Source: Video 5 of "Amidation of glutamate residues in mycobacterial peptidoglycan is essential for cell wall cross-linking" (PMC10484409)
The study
The authors use CRISPR interference in Mycobacterium smegmatis to lower expression of murT and gatD, which encode an enzyme complex that amidates D-glutamate in peptidoglycan precursors. They follow growth and cell-wall labelling in live cells.

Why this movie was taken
By its number it belongs to the control set (movies S3-S6), in which the CRISPRi-MurT-GatD strain is filmed without the inducer anhydrotetracycline, so knockdown is not switched on. The frames carry no treatment label, so this is likely but not certain. Cells grow in 7H9 medium in a microfluidic device. Grey is the transmitted-light image. Fluorescent D-amino acids mark peptidoglycan: red should be TADA and blue HADA. The text says TADA was given first, then HADA; exact pulse times in this file are not stated. Single panel, one image every 10 min, clock in h:min from 00:00 to 23:20. Scale bar 5 µm.

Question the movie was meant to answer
How do these cells grow and divide over time, and where is each cell-wall label found as they do?

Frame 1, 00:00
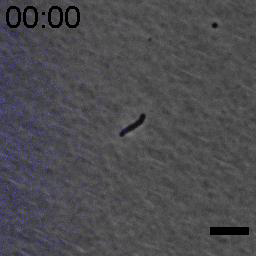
A single Mycobacterium smegmatis rod founds this lineage: about 4 µm long and slightly bent, with a smooth outline and no visible constriction or septum, so it is probably between divisions, although transmitted light could miss an early septum. Its shape is held by peptidoglycan, glycan strands cross-linked through short peptides, beneath the arabinogalactan and mycolic-acid layers. From other work, mycobacteria insert new wall mainly near the poles, with the old pole usually growing faster, and divide at a septum near mid-cell that becomes two new poles; the side wall is largely inherited. MurT-GatD amidates the D-glutamate of the precursor lipid II, a change thought to help the cross-linking enzymes use it. If this is the uninduced control, that supply should be near normal, giving a baseline for knockdown.

Fluorescent D-amino acids enter the peptide stems during wall synthesis or remodelling, so TADA followed by HADA should separate earlier from later labelled wall. Here the cell shows no clear TADA signal, and the faint HADA-channel tint toward one end cannot be told from the uneven background haze. The wall therefore appears essentially unlabelled at the start. One frame cannot show whether the cell is growing, or which pole is old.

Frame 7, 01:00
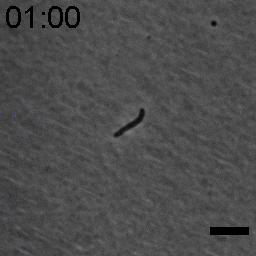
The cell is elongating, so it is actively building wall. In one hour it lengthens steadily from about 4.2 to roughly 5.4 µm with no obvious change in width, a gain of about a quarter that would give a doubling time of around 3 h if sustained, near the usual range for M. smegmatis in rich medium. The bend serves as a rough landmark on the older side wall: after allowing for stage drift, both ends have moved away from it, the end on the longer arm perhaps slightly further. This fits insertion at both poles, although without wall label the insertion sites cannot be mapped or the old pole identified. Lipid II supply and cross-linking evidently support extension without visible bulging, as expected without knockdown.

No constriction or septum is visible. The HADA-channel tint on the cell disappears within 10 min as the surrounding haze fades, supporting a background origin rather than labelled peptidoglycan; the new wall remains visibly unlabelled.

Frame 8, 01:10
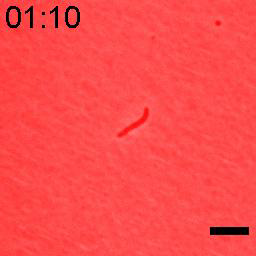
The founder cell is now probably bathed in TADA: the TADA channel jumps from undetectable to near-saturated across the whole field within one 10 min interval, far too fast and too uniform for wall synthesis by one cell. Free probe arriving with the medium is the simplest explanation, though an exposure or display change could contribute. The cell and nearby debris look equally flooded, so this is not evidence of labelled peptidoglycan.

From other work, mycobacteria incorporate such D-amino acids largely when L,D-transpeptidases exchange them for the terminal D-alanine of stem peptides, mostly at growing poles and septa. That exchange may have begun here, but it will show only once unbound TADA washes out. Because the cell had already elongated before exposure, the label should mark wall being built or remodelled from now on.

The cell keeps its bend, width and smooth outline, with no visible constriction; any lengthening is too small to resolve in 10 min. It shows no immediate harm.

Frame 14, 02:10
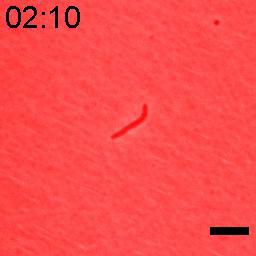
The cell keeps building wall throughout the TADA exposure, so the probe does not visibly stop growth. It lengthens gradually from about 5.4 to 6.6 µm at nearly constant width, a gain similar to the first hour's, although blur makes small rate differences unreliable. Measured from the bend, with stage drift allowed for, the long-arm tip advances roughly 0.7 µm and the short-arm tip about 0.4 µm. This strengthens the earlier hint of unequal growth at both ends: the long-arm end is probably the old pole, where the elongation machinery (organised by Wag31 in other work) is usually more active, though its birth history is unseen.

Free TADA still floods the field, so the pulse has probably lasted at least an hour. The added tips were presumably made with probe available and should carry label after washout, but wall-bound TADA cannot yet be distinguished. No clear constriction has formed, so the cell is still elongating without visible division.

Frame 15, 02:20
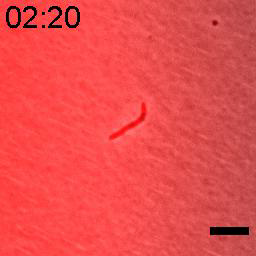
TADA is now starting to wash out, and the first sign of label held in the wall is emerging at the cell's ends. The free probe has fallen unevenly, much further on the bend side of the cell than beyond the long-arm tip, as expected if probe-free medium is displacing it, although uneven illumination could add to the gradient. The nearby debris turns dark as the probe leaves, while the cell stays strongly TADA-positive.

Within the cell, the short-arm tip is clearly brighter than the bend, though both sit in similar background. This suggests that the tip took up TADA during the pulse of just over an hour, while the older side wall at the bend took up less. It supports the earlier inference, from tip movement, that this end grows. The long arm also looks bright, but it lies in more residual probe, so the two poles cannot yet be compared. Lengthening over 10 min is within measurement error, and no constriction is clear.

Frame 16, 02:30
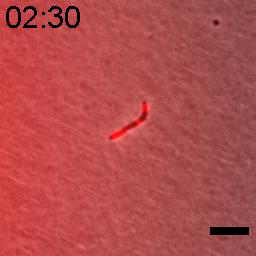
The cell's wall now shows where TADA was incorporated during the pulse, because free probe around it has fallen sharply while the cell's own label remains. Both pole-side regions are strongly labelled and the bend is dark, confirming that the bend is mostly older, less active side wall. The long arm carries the longer labelled stretch, roughly 2.5 µm against just over 1 µm on the short arm, supporting the guess that its end is the faster-growing, probably old, pole. Both stretches exceed the tip advance measured during the pulse, so TADA probably also entered existing wall by L,D-transpeptidase exchange, with blur adding some length.

The cell has also probably built a septum. A narrower TADA-positive patch lies just on the long-arm side of the bend, and a thin pale line crosses the cell there in transmitted light, where none was visible at 01:00. The brighter pole-side TADA shows no such line, so label glare does not explain it. The site is about 3 µm from the short-arm tip of a cell just over 7 µm long, an off-centre position that fits asymmetric division, and the outline is not yet pinched. The extreme tips look darker, possibly unlabelled wall added since probe levels fell, though an optical edge effect could do the same.

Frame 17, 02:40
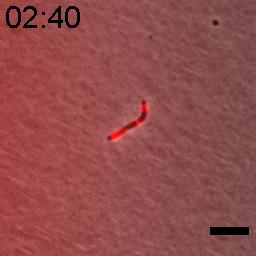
The cell is now adding unlabelled wall at both poles, so its TADA-labelled wall is left behind the advancing tips. As free probe falls further, each extreme tip has become a clearer dark cap, roughly half a micrometre long and wider than 10 min ago, while the stretch behind it stays bright. A fixed optical edge effect should not widen, so this favours the earlier suggestion of new polar wall made after probe levels dropped. The fading background may still make the caps easier to see. Allowing for stage drift, the long-arm tip advances about 0.2 µm and the short-arm tip about 0.1 µm, close to measurement error but consistent with growth at both ends.

The bend and the segment beyond the central patch stay dark, so labelled wall is not visibly spreading along the side wall. The central patch and the pale line across it persist in the same place, which strengthens the reading of a septum partly built during the TADA pulse; the outline shows no clear pinch.

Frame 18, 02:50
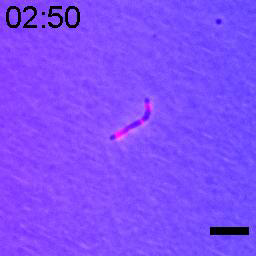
The founder cell is now probably in the second pulse. HADA signal jumps across the whole field within 10 min, much as TADA did at 01:10, so it is best read as free probe arriving rather than label built into wall. Some TADA haze remains on the long-arm side, so the two probes may briefly overlap.

The cell's own TADA pattern survives the medium change: both pole-side stretches, the dark bend and the narrow central patch hold their places, as expected for label covalently held in peptidoglycan. The label-poor caps persist at roughly 0.6 µm, perhaps slightly longer, which supports polar addition since TADA began to leave. Each tip's advance is near measurement error.

L,D-transpeptidases can presumably now exchange HADA into stem peptides, most actively near the tips, beyond the TADA wall. Bound HADA cannot be separated from the flood until washout. At the central patch the pale line across the cell is sharper than 10 min ago, as expected for a maturing septum, although the outline is still not clearly pinched.

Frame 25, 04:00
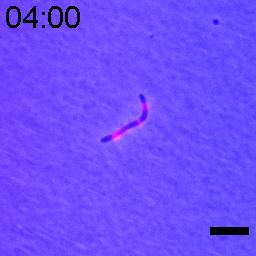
The cell is growing by adding wall at both poles while the labelled wall between them stays put. Allowing for stage drift, the long-arm tip advances about 0.8 µm and the short-arm tip about 0.6 µm in 70 min. The TADA-poor caps lengthen from 0.6-0.7 µm to roughly 1.4 and 1.1 µm, while both TADA stretches and the central patch keep their positions relative to the bend. This largely settles that the caps are post-pulse wall rather than an edge effect: the tips move away from stable labelled wall.

Residual TADA clears early on, but free HADA still floods the field. The newer cap wall was therefore presumably made with HADA available, although bound signal remains hidden.

At roughly 9.4 µm, the cell has more than doubled its starting length. It keeps the TADA patch and the pale line across it throughout, so it has very probably been divided internally by a septum for more than an hour while its two halves stay joined end to end. Its outline remains almost unpinched, which fits a wall that holds the sisters together after the septum has formed.

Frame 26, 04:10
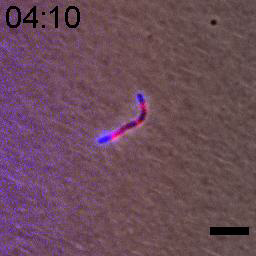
The cell's newest wall is now visible as HADA-labelled caps at both poles, because free HADA is washing out and leaving probe held by the cell. Each cap lies beyond the TADA-labelled stretch, so label order matches wall age from the older bend outward, directly supporting growth at both poles. The short-arm cap is the cleaner evidence, since its surroundings have mostly cleared. The long-arm cap is brighter and somewhat longer (about 1.6 against 1.2 µm), consistent with faster growth there, but it lies nearer the remaining free probe.

HADA reaches the TADA boundary without a clear gap, although roughly 0.6 µm of cap already existed when HADA arrived. L,D-transpeptidases therefore probably also exchanged HADA into that recent wall, though blur could hide a gap.

The septal site, still marked by the TADA patch and the pale line, gains no distinct HADA band. Septal wall was therefore probably built mostly during or before the TADA pulse, with little synthesis or exchange there during the second; the sisters remain attached.

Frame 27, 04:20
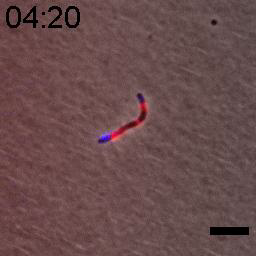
The cell now holds HADA in a band near each pole, with free probe almost gone around it, so this label is most likely bound in peptidoglycan. The long-arm band stays clearly brighter than the short-arm one, and residual probe can no longer explain much of that. This strengthens the case for more wall synthesis or exchange at the long-arm pole.

Both extreme tips now look dark, over roughly 0.4 µm, while the HADA bands still abut the TADA-labelled wall. The whole cell lengthens by only about 0.2 µm in 10 min, near measurement error, so growth in this interval alone cannot account for both dark ends; fading haze has probably unmasked them. They could be wall added since HADA began to fall. Alternatively, they could be less active tip wall, since other work places much mycobacterial insertion just behind the tip. Widening dark ends would favour the first; an unlabelled gap opening between HADA and TADA would favour the second.

The septal site keeps its TADA patch and pale line but still lacks a clear HADA band, and the sisters remain joined.

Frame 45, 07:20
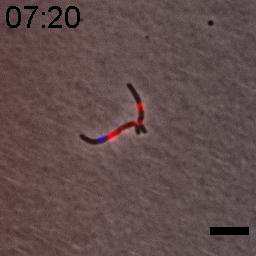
The founder has divided into two daughters, and both are now growing from four poles. The septal site, marked by the TADA patch and pale line, bends into a sharp kink by about 05:20. One blunt end emerges there by 05:40 and a second by 06:40; both are now roughly 1 µm long, side by side. They are probably the sister cells' new poles slipping past each other after separation. Their lack of label fits wall made after both pulses. Separation at this site confirms it as the septum, so the sisters stayed joined for about three hours after it could first be seen. The daughters look unequal, the long-arm one larger.

At the original poles, the dark ends have widened to about 2 µm or more, while the long-arm HADA band still abuts TADA wall. That favours insertion beyond the HADA-labelled wall, though a small inert tip cap remains possible. Short-arm HADA is now faint and flickers near detection, perhaps through bleaching, wall turnover or video compression.

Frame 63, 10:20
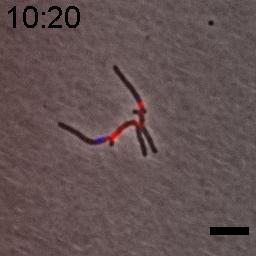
Both daughters are now in a second round of division while all four of their poles keep growing. Since 07:20 each old pole has added roughly 2.8-3.1 µm of unlabelled wall and each new pole about 2.5-2.6 µm, close to 0.9 µm per hour overall. In other work on this species, a new pole grows slowly for about 3 h on average before speeding up (PMC6978421). Here the new poles are at most slightly slower over this interval, so any such lag is largely over by 07:20.

In each daughter a dark notch appears by about 09:20 and a small blunt stub by 09:40; the short-arm daughter has one on either side by 10:00. As at the first division, these are probably new poles slipping past each other after septation, giving four cells. Both sites lie in or beside TADA-labelled wall, so septa form well behind the growing tips. The stubs look unlabelled, fitting wall made after the pulses.

HADA still borders TADA in the long-arm lineage, so this wall is not visibly stretched or diluted, and the outer cell inherits the HADA band. Faint, flickering short-arm HADA remains detectable beside the other pole-side TADA.

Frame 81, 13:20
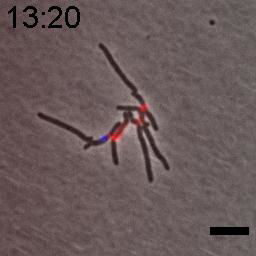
The lineage is now entering a third round of division, and each of the four cells appears to be producing its own pair of sisters. New ends or kinks appear in both long-arm cells by about 12:20, in the inner short-arm cell by 12:50 and in the outer short-arm cell by 13:20. This follows the second round by roughly 2.5-3.5 h, so division stays frequent but is not synchronous. The latest splits may be incomplete.

In both outer cells the site lies in unlabelled wall beyond the labelled bands. The long-arm HADA band, still bordering TADA, therefore stays with the inner sister, and the outermost cell is built almost wholly of post-pulse wall.

The original poles add about 3-3.5 µm in 3 h, while the poles born in the second round add nearer 2-2.4 µm. That modest difference fits slower new-pole growth, which my last note did not detect for the first-round poles. No cell visibly bulges or lyses, as expected if precursor amidation is intact.

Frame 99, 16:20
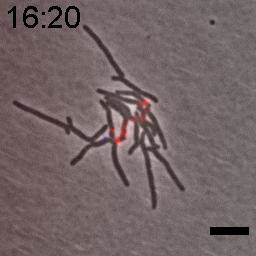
The lineage is now entering a fourth round of division. The third-round split in the outer short-arm cell, tentative at 13:20, is confirmed by two ends slipping past each other. The outermost long-arm cell kinks again by 14:50 and the outermost short-arm cell by about 15:20, some 2-2.5 h after their previous splits. Blunt stubs also appear by about 15:20 along two cells near the colony centre, though crowding hides their ancestry. All these sites lie in unlabelled wall.

The freely extending older tips advance about 3.1-3.5 µm in 3 h, against 2.6-2.7 µm for the third-round poles beside the HADA band. This again fits slower growth at newly formed poles, although sliding and pushing affect tip positions.

TADA remains in the colony core while unlabelled wall accumulates outside it, as expected for polar insertion. HADA fades but still borders a small TADA segment, so bleaching or wall turnover is likelier than dilution by inserted wall. The cells stay rod-shaped, without obvious bulging or lysis.

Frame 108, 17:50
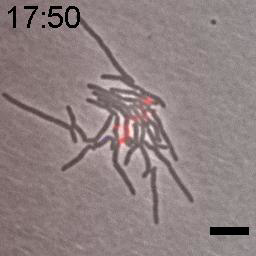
The lineage continues its fourth round of division while the poles it has just made grow out. One of the long outward cells in the short-arm half of the colony is smooth until about 17:00, shows a slight notch by 17:20, and by 17:40 has two offset ends lying side by side. Visible separation thus takes only a few 10 min frames. In other work, actinobacterial sisters part abruptly when the outer wall layer breaks, well after the septum is built; something similar is likely here. The site lies in unlabelled wall. A sharper kink in a cell below the HADA band may be another split, still uncertain.

The crossed ends born before 16:20 on the outer long-arm side each advance about 1.3 µm in 1.5 h, against roughly 1.9 µm for the freest older tips, again suggesting slower young poles, although pushing contributes.

In the core, growing rods pack closer together and the HADA-bearing cell bends, probably under neighbours' pressure. TADA stays confined there; crossing cells now make the HADA-TADA border hard to trace. I see no bulging or lysis.

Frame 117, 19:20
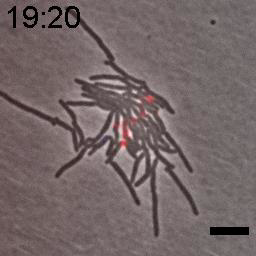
The lineage is dividing again at its edges while old and young poles keep extending. Two long outward cells, one beyond the upper TADA patch and one on the opposite side, become kinked or notched by about 18:40 and show offset ends by 19:20. The outermost long-arm cell gains a small side stub by about 19:00, roughly 4 h after its last visible split, so its division is tentative. The uncertain kink below the HADA band now has an offset end, supporting a split there. These sites lie in unlabelled wall.

The outermost long-arm site leaves about 5 µm toward the young pole but at least 8 µm toward the older one, whose tip has left the field. That asymmetry fits faster old-pole growth; the crossed young poles again advance only about 1.2-1.3 µm in 1.5 h.

Gaps in the core close as growing rods crowd or overlap. TADA persists there and HADA remains faintly in place. No bulging or lysis is visible.

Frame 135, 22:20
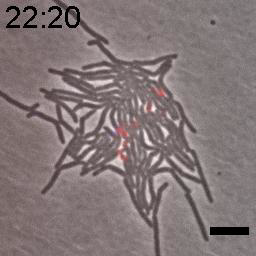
The lineage keeps dividing at its edges and packing its interior with new rods. The outermost long-arm cell's tentative split is confirmed by 20:00, when two ends cross, and those young poles now overlap by about 4 µm. Its outer sister then splits again, about 2 h after the earlier stub: a new stub appears by about 21:00 and its ends overlap by about 2 µm now. The outermost short-arm cell likewise splits again, notched by 20:40 and crossing by about 21:20. The long outward cell on the short-arm side that had offset ends by 19:20 shows a new notch about 3 h later, and its vertical neighbour is notched by 20:00 and has a side end by 20:40.

Beyond the upper TADA patch, two cells joined end to end, probably sisters, fold from a shallow bend at 19:20 to nearly a right angle by about 20:00. In other actinobacteria sisters can snap apart almost instantly (PMC4999543); this slower folding over several frames fits continued growth and neighbour pressure, whatever the speed of the break itself.

Near the HADA band, a few rods become a tight parallel bundle. The TADA patches spread apart, with the outermost pair going from roughly 6.5 to 9.5 µm, and one long strip breaks into pieces. Growth of unlabelled wall between inherited segments, with neighbours pushing, is the likeliest cause; overlap and fading may add to it. HADA remains faintly beside TADA. No cell visibly bulges or lyses.

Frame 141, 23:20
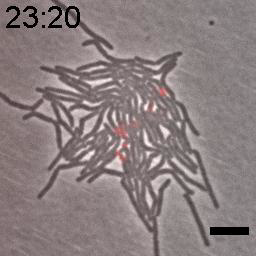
The lineage is still dividing and extending at the last frame. The notched outward cell on the short-arm side has now split, with two blunt ends lying side by side. Its vertical neighbour shows a probable new break below the side end. The outermost long-arm sisters now overlap by about 3.5 µm, up from about 1.8, so each young pole adds roughly 0.8 µm in an hour. As they extend, both cells bend at their contact, probably because the tips slide apart while the rods stay pressed together. Other free tips advance about 0.6-1.2 µm, with pushing contributing.

TADA remains in scattered core patches, the outermost pair slightly further apart. HADA is not evident now, but it flickers in and out over the hour, so it is near detection rather than suddenly lost. These rods keep making unlabelled wall outside the inherited label, without visible bulging or lysis. This supports, but cannot prove, that MurT-GatD is not depleted.

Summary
*M. smegmatis* lengthens by adding peptidoglycan near its poles, while side wall is largely inherited. The founder grew from about 4.2 to 9.4 µm by 04:00 and took up both probes without visibly stopping. After TADA exposure (about 01:10-02:20), label lay in both pole-side stretches and a narrow patch near the bend, which itself stayed dark. From 02:30 a thin pale line crossed the cell at that patch in transmitted light, very probably a septum. After HADA exposure (about 02:50-04:10), HADA lay poleward of TADA at both ends, brighter on the long arm; the septal site gained no clear HADA and later wall was unlabelled. The founder's two halves separated at the septal site between about 05:20 and 06:40. Further rounds became visible from about 09:20, 12:00 and 14:40, increasingly out of step, with new ends sliding past each other. By 23:20 the lineage was a crowded colony of unlabelled rods around scattered TADA patches, with HADA near detection. I saw no bulging or lysis. This fits adequate MurT-GatD activity, though neither amidation nor knockdown was measured.

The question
Partly, and quite clearly for early growth. Cells extend from both poles and divide repeatedly behind their growing tips. Frames 02:30 and 04:10 show the label order: mostly older wall at the bend, then TADA, then HADA toward each tip. Frame 02:30 also shows TADA at the first septum, before frames 07:20 and 10:20 show the first two rounds of division; 16:20 and 23:20 show inherited label left in the core while unlabelled wall extends outward. Faster old-pole growth is suggested, but the founder's pole ages are unknown. Only one septum was caught during labelling, crowding hides late ancestry, and one lineage without a treatment label or knockdown comparison cannot establish the effect of MurT-GatD.

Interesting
First, HADA met TADA without a clear gap, although about 0.6 µm of cap preceded HADA. L,D-transpeptidases may exchange label into recent wall; moderate confidence, since blur or probe overlap could hide a gap. Test with higher-resolution pulses in transpeptidase mutants, alongside a lipid II-incorporated probe.

Second, the septum was visible by 02:30 as a TADA patch with a pale line across it, about three hours before the first free end appeared at 05:40. The sisters therefore seem to stay joined long after the septum is built; fairly high confidence that the site is the septum, moderate that it was complete so early. Film FtsZ or Wag31 and a membrane dye with TADA.

Third, poles from the first division grew only slightly slower than old poles between 07:20 and 10:20, whereas several later-born poles lagged more clearly. Other work finds a lag averaging about 3 h before new poles speed up (PMC6978421), so part of the first lag may have passed around separation, before 07:20. The lag may also vary with generation or cell length; low confidence, because few poles were measured and neighbours push. Track many lineages in narrow channels with Wag31 reporters and repeated short pulses.

